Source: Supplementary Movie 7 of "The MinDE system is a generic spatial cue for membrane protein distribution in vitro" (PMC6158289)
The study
The authors rebuild the E. coli MinD/MinE system from purified proteins, ATP and artificial lipid membranes, without cells, and test whether it affects other membrane-bound proteins that are not known to interact with it.

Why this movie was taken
It moves the test from large flat membranes to closed, rod-shaped compartments. These are moulded in PDMS, lined with a supported lipid bilayer and covered by air, and are larger than a bacterium. They contain 1 µM MinD (30% EGFP-MinD), 2 µM unlabelled MinE, 0.5 µM mCh-MTS(BsD) and ATP; concentrations inside may be higher, because buffer was removed to the compartment rim. mCh-MTS(BsD) is a model peripheral membrane protein: mCherry fused to the membrane-targeting helix of B. subtilis MinD, able to bind to and leave the membrane. Left panel, green: EGFP-MinD. Right panel, magenta: mCh-MTS(BsD) in the same compartment. Confocal fluorescence, 250 frames, printed clock 0 to 767 s (about 3 s per frame). Scale bars 10 µm.

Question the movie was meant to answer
How are MinD and the model membrane protein each distributed in the compartment over time, and is there any relation between the two?

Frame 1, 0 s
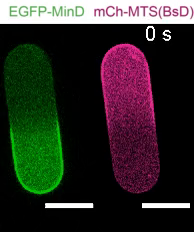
MinD and MinE form a self-organising pair fuelled by ATP. From other work, MinD-ATP dimerises and inserts its amphipathic helix into the membrane, recruiting more MinD; MinE binds this MinD, triggers ATP hydrolysis and releases it, and MinD must exchange ADP for ATP before rebinding. In E. coli this cycle drives pole-to-pole oscillation. Here it runs in a membrane-lined rod about 30 µm long, roughly ten times a bacterium's length, alongside mCh-MTS(BsD), a reversible membrane binder with no known affinity for MinD or MinE. The experiment asks whether MinD's pattern nevertheless affects where this bystander sits.

The system is already polarised. MinD occupies the membrane of the lower half, where EGFP-MinD lines the wall and pole cap and falls off near mid-compartment. mCh-MTS(BsD) shows the reverse: it lines the upper half and is depleted where MinD is dense. This opposition argues against fluorescence bleed-through, which would make the two signals coincide. Probably dense MinD, perhaps with unlabelled and therefore unseen MinE, hinders mCh-MTS(BsD) binding or displaces it along the membrane. One frame cannot establish cause, since a fixed difference between the two ends could also separate them; if MinD switches poles, the bystander's response will be the test.

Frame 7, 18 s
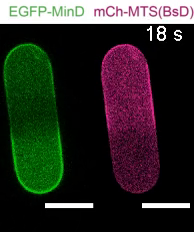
MinD is beginning to switch poles. Its zone in the lower half shrinks toward that pole, with the edge along the side walls retreating about 2 µm and the remaining MinD dimming slightly, while from about 12 s a new MinD layer forms on the opposite pole cap and spreads down the adjoining walls. By 18 s MinD lines both ends, with a gap at mid-compartment. This fits the known cycle: MinE probably releases MinD fastest at the zone's edge, and MinD that has reloaded ATP rebinds where MinE is scarce. MinE is unlabelled, so its part is inferred.

mCh-MTS(BsD) starts to respond. It stays strong at the upper pole until about 9 s, then weakens there as MinD arrives; part of this drop is a dimming of the whole field, and a clear bystander line still marks the upper cap at 18 s. By then its relative peak has moved to the mid-compartment walls where MinD is sparse. This begins to weaken the idea of a fixed difference between the ends and favours MinD-dependent exclusion, by lost binding, lateral displacement or both. The lower pole, still MinD-coated, has not visibly regained mCh-MTS(BsD).

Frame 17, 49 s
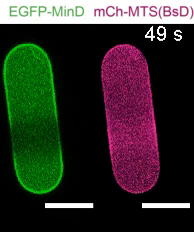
MinD is moving its territory toward the other pole. The new zone strengthens on the upper cap and extends along the side walls to just past mid-compartment, while the old zone shortens toward the lower pole, which is still coated at 49 s. The MinD-poor gap between them therefore travels about 4–5 µm in 31 s, roughly 0.15 µm/s. Probably MinE strips MinD from the old zone's retreating edge, and MinD that has reloaded ATP adds to the growing zone.

mCh-MTS(BsD) tracks this gap. Its peak shifts continuously with the MinD minimum and forms a clear band by 49 s on membrane that was depleted at 18 s; the fainter look around 21–27 s is a dimming of the whole field. A band that moves with the gap argues strongly against fixed membrane differences. mCh-MTS(BsD) also rises on the lower cap although MinD there has hardly thinned, so the bystander level is not set by local MinD alone. A gain at a distant, still-coated pole could come from molecules freed at the newly occupied pole and rebinding from solution, or from less MinE at this pole; neither is visible. Some mCh-MTS(BsD) remains at the MinD-rich upper pole, so exclusion is graded.

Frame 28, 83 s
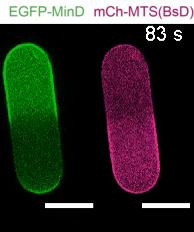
MinD has nearly completed its pole switch. The old zone retreats onto the lower pole cap, where only a thin, fading MinD layer remains by 83 s, while the upper zone grows denser, especially along its side walls. Its edge no longer advances and holds near mid-compartment, so the MinD-poor gap now widens rather than travels. Probably MinD released from the old pole reloads ATP and joins the upper zone, while MinE gathering at that zone's edge balances further spread; MinE is unseen, so this is a guess.

mCh-MTS(BsD) broadens with the gap, from a band at 49 s to most of the lower half, and rises further on the lower cap as MinD leaves it. It declines across the upper half, most clearly by 77–83 s and slightly more just inside the MinD edge, long after MinD first lined that membrane. The arrangement is now close to a mirror image of 0 s: membrane at both ends has gained and lost the bystander, strengthening the case for reversible, MinDE-dependent exclusion. From first MinD on the upper cap to loss of most MinD from the lower cap, this handover has taken roughly 70 s.

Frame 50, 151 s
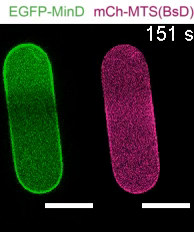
MinD completes its first pole switch, pauses, then starts the return trip. Its last layer leaves the lower cap by about 104 s, and the upper zone holds with only slow edge retreat. Between about 129 and 138 s MinD rebinds the lower cap, then spreads up the walls within roughly 15 s, as the upper zone dims and shortens. Total MinD on the wall in this optical section falls during the hold and rises again at the takeover, which fits release into solution until reloaded MinD-ATP is abundant enough for cooperative binding where MinE is probably scarce. Successive cap takeovers, near 12 s and 129–138 s, put the half-cycle at about 120 s.

mCh-MTS(BsD) fills the MinD-poor lower half, cap included, until about 132 s. As MinD returns it fades from that cap and by 151 s peaks around mid-compartment, overlapping the gap and the thinner front of the new zone. At the same time it partly recovers at the upper cap although MinD there has barely fallen, as it did at the lower cap by 49 s. Exclusion has thus repeated from the opposite pole, further evidence against fixed membrane differences, and the paired loss and distant gain suggest, without proving, some exchange through solution.

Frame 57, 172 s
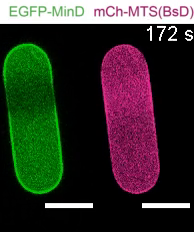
MinD is repeating the travelling phase of the switch in the opposite direction. The lower zone becomes denser along the side walls and its front moves just past mid-compartment, while the upper zone retreats toward its cap, which is still coated at 172 s. The MinD-poor gap shifts about 3 µm in 21 s, roughly 0.15 µm/s, much the same pace as on the first pass. MinE-driven release at the retreating edge, with rebinding in the growing zone, remains the likely engine.

mCh-MTS(BsD) is redistributed with the gap. At 151 s its enrichment still overlapped the thin new MinD front; as that front thickens, the bystander fades there by 157–160 s, then accumulates further toward the upper pole, forming a clear band in the gap by 169–172 s. It is lowest just behind the advancing MinD edge. This suggests that exclusion depends on MinD(E) density, or lags its arrival. It also keeps rising at the upper cap, where MinD is still nearly as dense as before, so MinD density alone does not explain it. The whole field brightens late on, so part of the band's gain may be an imaging change, but not its position.

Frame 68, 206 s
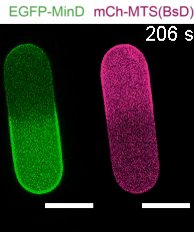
MinD completes its second pole switch, restoring essentially the arrangement seen at 0 s. The upper zone clears from the side walls toward the pole, leaving a thin cap layer that fades between about 191 and 206 s. The lower zone grows denser along its side walls, but its front stalls near mid-compartment and then slips back by less than 1 µm. The gap therefore widens again by loss at the old pole. Probably MinD released there reloads ATP and thickens the remaining zone, while unseen MinE checks its front.

mCh-MTS(BsD) fills the upper half in the same order that MinD leaves: side walls first, with the cap recovering clearly from about 191 s. It falls across the lower half, especially just inside the MinD edge, though some persists at the lower cap. One full cycle of reversal now supports reversible, MinDE-dependent exclusion.

The two caps cleared about 117 s apart, which agrees with the half-cycle of about 120 s given by the takeovers.

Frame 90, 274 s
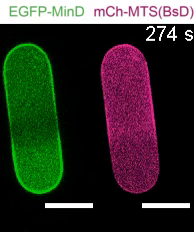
MinD holds its lower zone and then starts its third pole switch, so the oscillation is sustained. The upper cap is nearly clear of MinD from about 218 to 240 s, while the lower zone's edge slips back slowly by a few micrometres. MinD then rebinds the upper cap between about 252 and 261 s and lines the side walls almost to mid-compartment by 274 s, leaving a gap just beyond the middle. Again a slow loss precedes a fast takeover, as expected if released MinD must reload ATP before binding cooperatively where unseen MinE is probably scarce.

mCh-MTS(BsD) extends its territory behind the retreating edge. At 261 s it is still strong at the upper pole although MinD already lines that cap; by 274 s it has dropped there and is strongest along the walls near the gap. MinD's arrival thus precedes the bystander's loss by several seconds, suggesting that MinDE drives the exclusion once dense enough.

Takeovers near 12, 129–138 and 252–261 s keep the half-cycle at about 120–125 s.

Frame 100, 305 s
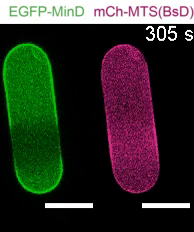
MinD is in the travelling phase of its third switch, repeating the downward pass seen between 18 and 49 s. The upper zone thickens along its side walls and its front advances about 3 µm, while the lower zone retreats roughly 5–6 µm toward its still-coated cap. The MinD-poor gap thus both moves and widens, shifting at roughly 0.13 µm/s. Faster loss than spread suggests that MinE-driven release at the old edge outpaces extension, with much of the reloaded MinD probably thickening the upper zone instead.

mCh-MTS(BsD) redistributes with the gap. Around 280 s it is still fairly even across the upper half, although MinD already lines those walls. As MinD thickens it fades there, most deeply just inside the advancing edge by 298–305 s, and accumulates on lower-half walls depleted at 274 s. Some persists at the upper cap, and at the lower cap it increases while MinD still coats that membrane, the same early recovery seen at the old pole in both previous switches. The loss follows MinD's build-up rather than first arrival, but a density threshold, slow displacement and unseen MinE remain indistinguishable.

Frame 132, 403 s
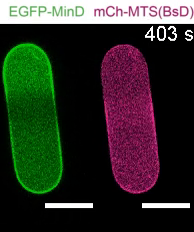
MinD finishes its third pole switch, holds the upper zone, then starts a fourth. The lower cap still carries MinD at 320 s but is nearly clear by 339–354 s, while the upper zone is dense. That zone's edge then slips back roughly 3 µm by 388 s. MinD rebinds the lower cap between about 382 and 391 s and by 403 s lines the side walls almost to mid-compartment, as the upper zone dims and shortens. This cap was last taken over at 129–138 s, so a full cycle takes about 250 s and ATP is evidently still sustaining it.

mCh-MTS(BsD) refills the lower half, cap included, by 339 s, although a sudden brightening of the whole field near 330 s exaggerates the gain, and it remains strong there at 388 s as MinD returns. By 403 s it has dropped sharply there and is strongest along mid-compartment walls, around the gap. Loss again lags MinD's arrival by several seconds. As it is lost there, its share begins to rise again in the upper half, which MinD still coats. A gain some 20–30 µm away within about 15 s is hard to reach by diffusion along the membrane and fits bystander that leaves one pole and rebinds elsewhere, though a drop in unseen MinE at the old pole could also permit it.

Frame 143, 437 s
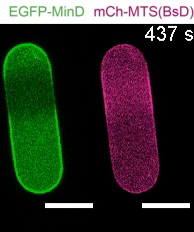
MinD is in the travelling phase of its fourth switch, moving its territory toward the lower pole as it did between 151 and 172 s. The lower zone's front advances roughly 3 µm to just past mid-compartment by about 419 s, then stalls while the zone behind it thickens. The upper zone keeps retreating, by about 5 µm in all, but still coats its cap. The MinD-poor gap thus first moves and then mainly widens. The front's stall during continued loss opposite suggests that the two edges are controlled separately, probably by unseen MinE accumulating at each.

mCh-MTS(BsD) follows this gap from mid-compartment into the upper half, forming strong wall bands there by 431–437 s. It falls most deeply just inside the lower MinD front from about 416 s, while some persists at the lower cap. Its recovery at the upper cap, already begun at 403 s, continues even though MinD there is still dense. The gain in the gap itself could come from detached protein rebinding or from lateral transport, and these frames cannot weigh the two.

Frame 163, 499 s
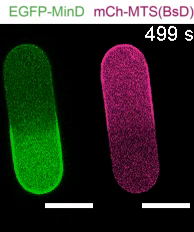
MinD completes its fourth pole switch, then holds the lower zone while its edge slips back. The upper layer shrinks onto its cap by about 446 s, thins by 459 s and is nearly gone by 468–477 s. The lower zone meanwhile grows denser, especially on its side walls, probably because released MinD reloads ATP and rebinds there. Its front stays near mid-compartment until roughly 460 s, then retreats about 2 µm by 499 s, perhaps as unseen MinE builds up at that edge. The upper cap shows at most a trace of MinD at 499 s, too faint to call the next takeover. This cap cleared roughly 260–265 s after its previous clearing, so the cycle may be slowing slightly from about 245–250 s.

mCh-MTS(BsD) refills the upper cap between about 446 and 468 s, as MinD leaves, and then extends behind the retreating edge. It also keeps fading from the lower cap for about 100 s after MinD's arrival, while MinD there thickens only modestly. This is consistent with density-dependent exclusion, but so slow a decline also leaves room for gradual displacement or MinE build-up.

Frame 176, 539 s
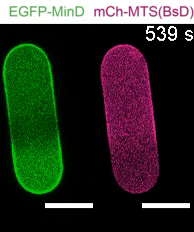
MinD ends its hold at the lower pole and starts a fifth pole switch, so ATP is still driving the cycle. Through 517 s the lower zone's edge slips back by about 1 µm while the upper half stays almost free of MinD. A thin MinD layer then lines the upper cap by 527 s and the side walls almost to mid-compartment by 539 s, as the lower zone dims and its edge retreats another 2 µm. This quicker retreat fits a handover in which the new zone captures reloaded MinD-ATP that would otherwise rebind the old one. The upper cap was last taken over near 252–261 s, so this cycle took about 265 s, supporting the slight slowing; nucleotide depletion or changing concentrations could explain it, but neither is measured.

mCh-MTS(BsD) still lines the upper cap at 527 s, alongside the first MinD, then falls across the upper half by 533–539 s. It persists mainly on the walls near the MinD-poor gap, so its loss again follows MinD's arrival by several seconds.

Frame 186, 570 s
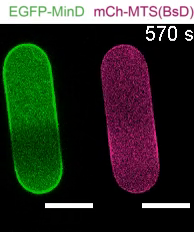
MinD is in the travelling phase of its fifth switch, with its territory moving toward the upper pole as at 274–305 s. The upper zone's front advances past mid-compartment by about 548 s, then largely stalls while the zone thickens and its edge sharpens. The lower zone dims and keeps retreating, by about 5 µm in all, but still coats its cap. The MinD-poor gap therefore first shifts, then mainly widens. This repeats the early stall seen from the other pole, supporting separate control of the two edges: unseen MinE probably checks the new front while still stripping the old zone.

mCh-MTS(BsD) is still fairly even through mid-compartment at 545–548 s, although thin MinD already lines part of it. From 554 s it falls there, most deeply just inside the thickening front, and accumulates on the lower-half walls in the gap, which were depleted at 539 s. Some persists at the upper cap. Exclusion again follows MinD's build-up and stays partial, strongest near the front rather than at the pole, perhaps where MinDE is densest.

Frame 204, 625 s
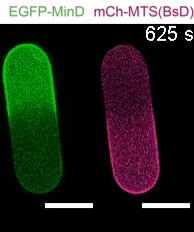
MinD completes its fifth pole switch and holds the upper zone, so the oscillator is still running. The lower cap layer thins through 588 s and is nearly gone by 597–607 s, with no clear rebinding by 625 s. The upper zone becomes slightly denser along its side walls, even as its edge slips back by about 2–3 µm. MinD is therefore held in a shorter territory, probably because some molecules released from the old pole reload ATP and rebind behind a front that unseen MinE is eroding, while the falling wall total suggests that others stay in solution. This cap last cleared near 323–336 s, about 265 s earlier, which fits the modest slowing.

mCh-MTS(BsD) spreads from the gap into the lower half, regains the cap by 588–597 s, and then extends behind the retreating edge. It also keeps fading throughout the upper half: the cap, where some persisted at 570 s, shows hardly any bystander line by 625 s. The bystander signal is declining over the whole section, perhaps by bleaching, but its share at the upper cap also falls, while MinD there stays nearly constant. This late loss therefore points to something slower than MinD density, such as gradual displacement or MinE build-up, which the movie does not report.

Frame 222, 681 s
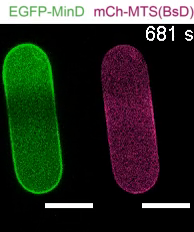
MinD ends its hold at the upper pole and begins a sixth switch, so ATP still supports the cycle. The upper zone's edge slips back about 2–3 µm by 662 s, while the lower half stays almost free of MinD. MinD then clearly lines the lower cap by 671 s and the side walls almost to mid-compartment by 681 s, as the upper zone shortens and its edge retreats faster. Slow erosion before rapid capture again suggests that reloaded MinD-ATP must build up before it binds cooperatively, probably where unseen MinE is scarce. This cap was last taken over near 382–391 s, so the cycle now takes about 280 s, continuing the gradual slowing; its cause remains unmeasured.

mCh-MTS(BsD) still lines the lower half at 671 s alongside the first MinD. By 681 s it has dropped along the walls and cap there and is strongest on mid-compartment walls around the gap and the thin new front. Its share meanwhile begins to recover at the upper pole, although MinD there is unchanged. The MinD-first order has therefore repeated, with a lag of only a few seconds, and exclusion still works at the slower pace.

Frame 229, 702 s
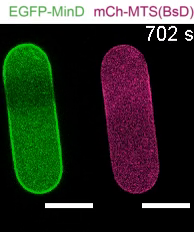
MinD is in the travelling phase of its sixth switch, carrying its territory toward the lower pole. The lower zone thickens along its side walls and its front advances about 5 µm, to 2–3 µm beyond mid-compartment, while the upper zone retreats roughly 3 µm, still coating its cap. The MinD-poor gap thus shifts at roughly 0.15–0.2 µm/s, no slower than between 151 and 172 s. Since the whole cycle has lengthened, the delay lies mainly in the hold: the wait between a cap's clearing and its next takeover has grown from about 60 s to about 85 s, while the handover from new cap to cleared old cap has stayed near 60 s. Accumulation of reloaded MinD-ATP, rather than binding at the new front or release at the old edge, is therefore the likely slow step.

mCh-MTS(BsD) fades from mid-compartment walls as the new front thickens, becoming lowest just inside it by 690 s, and accumulates in the gap, forming wall bands in the formerly depleted upper half by 696–702 s. Its overall signal also rises late, perhaps an imaging change, but that cannot explain the band's shift. Some persists at the lower cap and more returns to the still MinD-coated upper cap, so exclusion remains partial at this phase.

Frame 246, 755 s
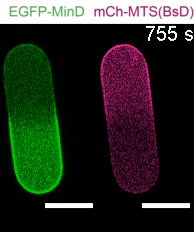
MinD completes its sixth pole switch and enters the lower-pole hold, finishing a third full cycle. The upper layer has cleared from the walls next to the gap, then thins on the cap and is nearly gone by 736–745 s. The lower zone grows denser, probably as released MinD reloads ATP and rebinds there. Its edge holds near mid-compartment until about 727 s, then slips back roughly 2 µm, probably because unseen MinE-driven release there begins to exceed rebinding. The upper cap cleared about 270 s after its last clearing, compared with about 245 s for the first clearing-to-clearing interval at the lower cap, so the slowing is modest. This handover again took about 55–60 s, in line with a delay that lies in the holds.

mCh-MTS(BsD) spreads from the gap toward the upper pole, regains the cap from about 721–727 s, and then extends behind the retreating edge. It fades through the lower half, and later from that cap, well after MinD first lined them. The repeated return to the 0 s arrangement shows that exclusion stays reversible, though rebinding and lateral transport remain unseparated.

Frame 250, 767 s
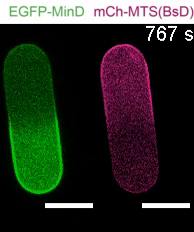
MinD stays in its lower-pole hold, with little visible change. The dense zone still lines the lower cap and side walls, and its edge slips back by at most about 1 µm. The upper cap carries no more than a trace of MinD, with no new takeover. This does not mean the oscillator has stopped: the cap cleared only about 25–40 s ago, and earlier waits before a takeover lasted roughly 60–85 s. Probably MinD lost at the edge is still reloading ATP and has not yet reached a level for cooperative binding at the far pole.

mCh-MTS(BsD) keeps lining the upper cap and walls and remains depleted where MinD is dense, so the opposition persists without a moving front. Its overall signal has fallen by about a third since mid-movie, probably partly by bleaching, yet the contrast between the two halves is as strong as at the start. Over the whole movie, six pole switches each redistributed the bystander, with a first loss a few seconds behind MinD, a slow further decline, and an early recovery at the old pole before MinD left it. That strongly supports reversible, graded exclusion by MinDE, but its mechanism, and MinE's unseen share, remain unresolved here.

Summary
MinD and MinE form an ATP-driven oscillator. From other work, MinD-ATP binds membrane cooperatively, MinE gathers at the rear of the MinD zone and releases it [PMC6803595], and MinD must reload ATP before rebinding. In this 31 µm rod, MinD began on the lower half and switched poles six times in 767 s. It took over the upper cap near 12–20, 260 and 529 s, and the lower cap near 138, 391 and 671 s. In each switch MinD captured the far cap and lined its walls within roughly 15–30 s. A MinD-poor gap then moved toward the old pole at about 0.15 µm/s and widened until the old cap cleared. The new zone densified, and its edge slipped back before the next takeover. Cycles lengthened from about 245 s to 270–280 s, almost entirely in the hold: an empty cap waited about 60 s at first and 84 s later, while handovers stayed near 60 s. mCh-MTS(BsD) redistributed in opposition throughout, concentrating in the gap during switches and filling the MinD-poor half during holds. MinE was unlabelled, so its role here is inferred.

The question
MinD oscillates from pole to pole, and mCh-MTS(BsD) oscillates in opposition (correlation along the wall about -0.9), so the movie clearly answers how they are distributed and related. The frames at 0, 625 and 767 s show opposite halves occupied, then exchanged, then restored; 172 and 403 s show the bystander enriched around the travelling gap. Reversal at both ends rules out a fixed membrane difference. MinD's arrival precedes the bystander's half-loss by a few seconds in every switch, which supports MinDE-dependent exclusion. This movie has no MinE- or ATP-free control, but in the study's flat-membrane movie mCh-MTS(BsD) without MinDE stays uniform and steady. Exclusion is graded: incomplete just after MinD arrives, nearly complete along the dense zone late in a hold. Blocked binding, detachment and lateral displacement are not separated. Both routes are plausible: MinDE lowers the membrane density of peripheral proteins, and it moves lipid-anchored streptavidin sideways as a propagating barrier [PMC6803595]; the study's streptavidin compartment movie also shows opposition.

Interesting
1. Bystander loss has two phases: a drop within about 10–15 s of MinD's arrival, then a decline lasting roughly 100 s while MinD at the cap rises little or not at all (570–625 s). MinD density is therefore not the whole explanation; gradual displacement or MinE build-up could supply the rest. The time course is well supported, its cause is not. Test: label MinE, calibrate densities, and compare bystanders with different membrane residence times.

2. At each takeover the bystander begins to return to the old pole while MinD still coats it (by 49, 172, 305, 403 and 702 s). A gain up to 30 µm from the site of loss within about 15–30 s suggests release and rebinding through solution, or falling MinE at the old pole. The recovery recurs, so I am confident of it; the route is a guess. Test: bleach or photoconvert mCh-MTS(BsD) at one pole, and repeat with a bystander that cannot detach.

3. The new front stalls near mid-compartment while the old zone keeps shrinking, and only the hold lengthens over the movie. Total wall-bound MinD falls through each hold and rises at takeover, as if a dissolved pool must refill. Nucleotide depletion, evaporation or light damage could slow that step. I am moderately sure, given few cycles. Test: regenerate ATP, vary MinE dose, seal compartments and vary light exposure.

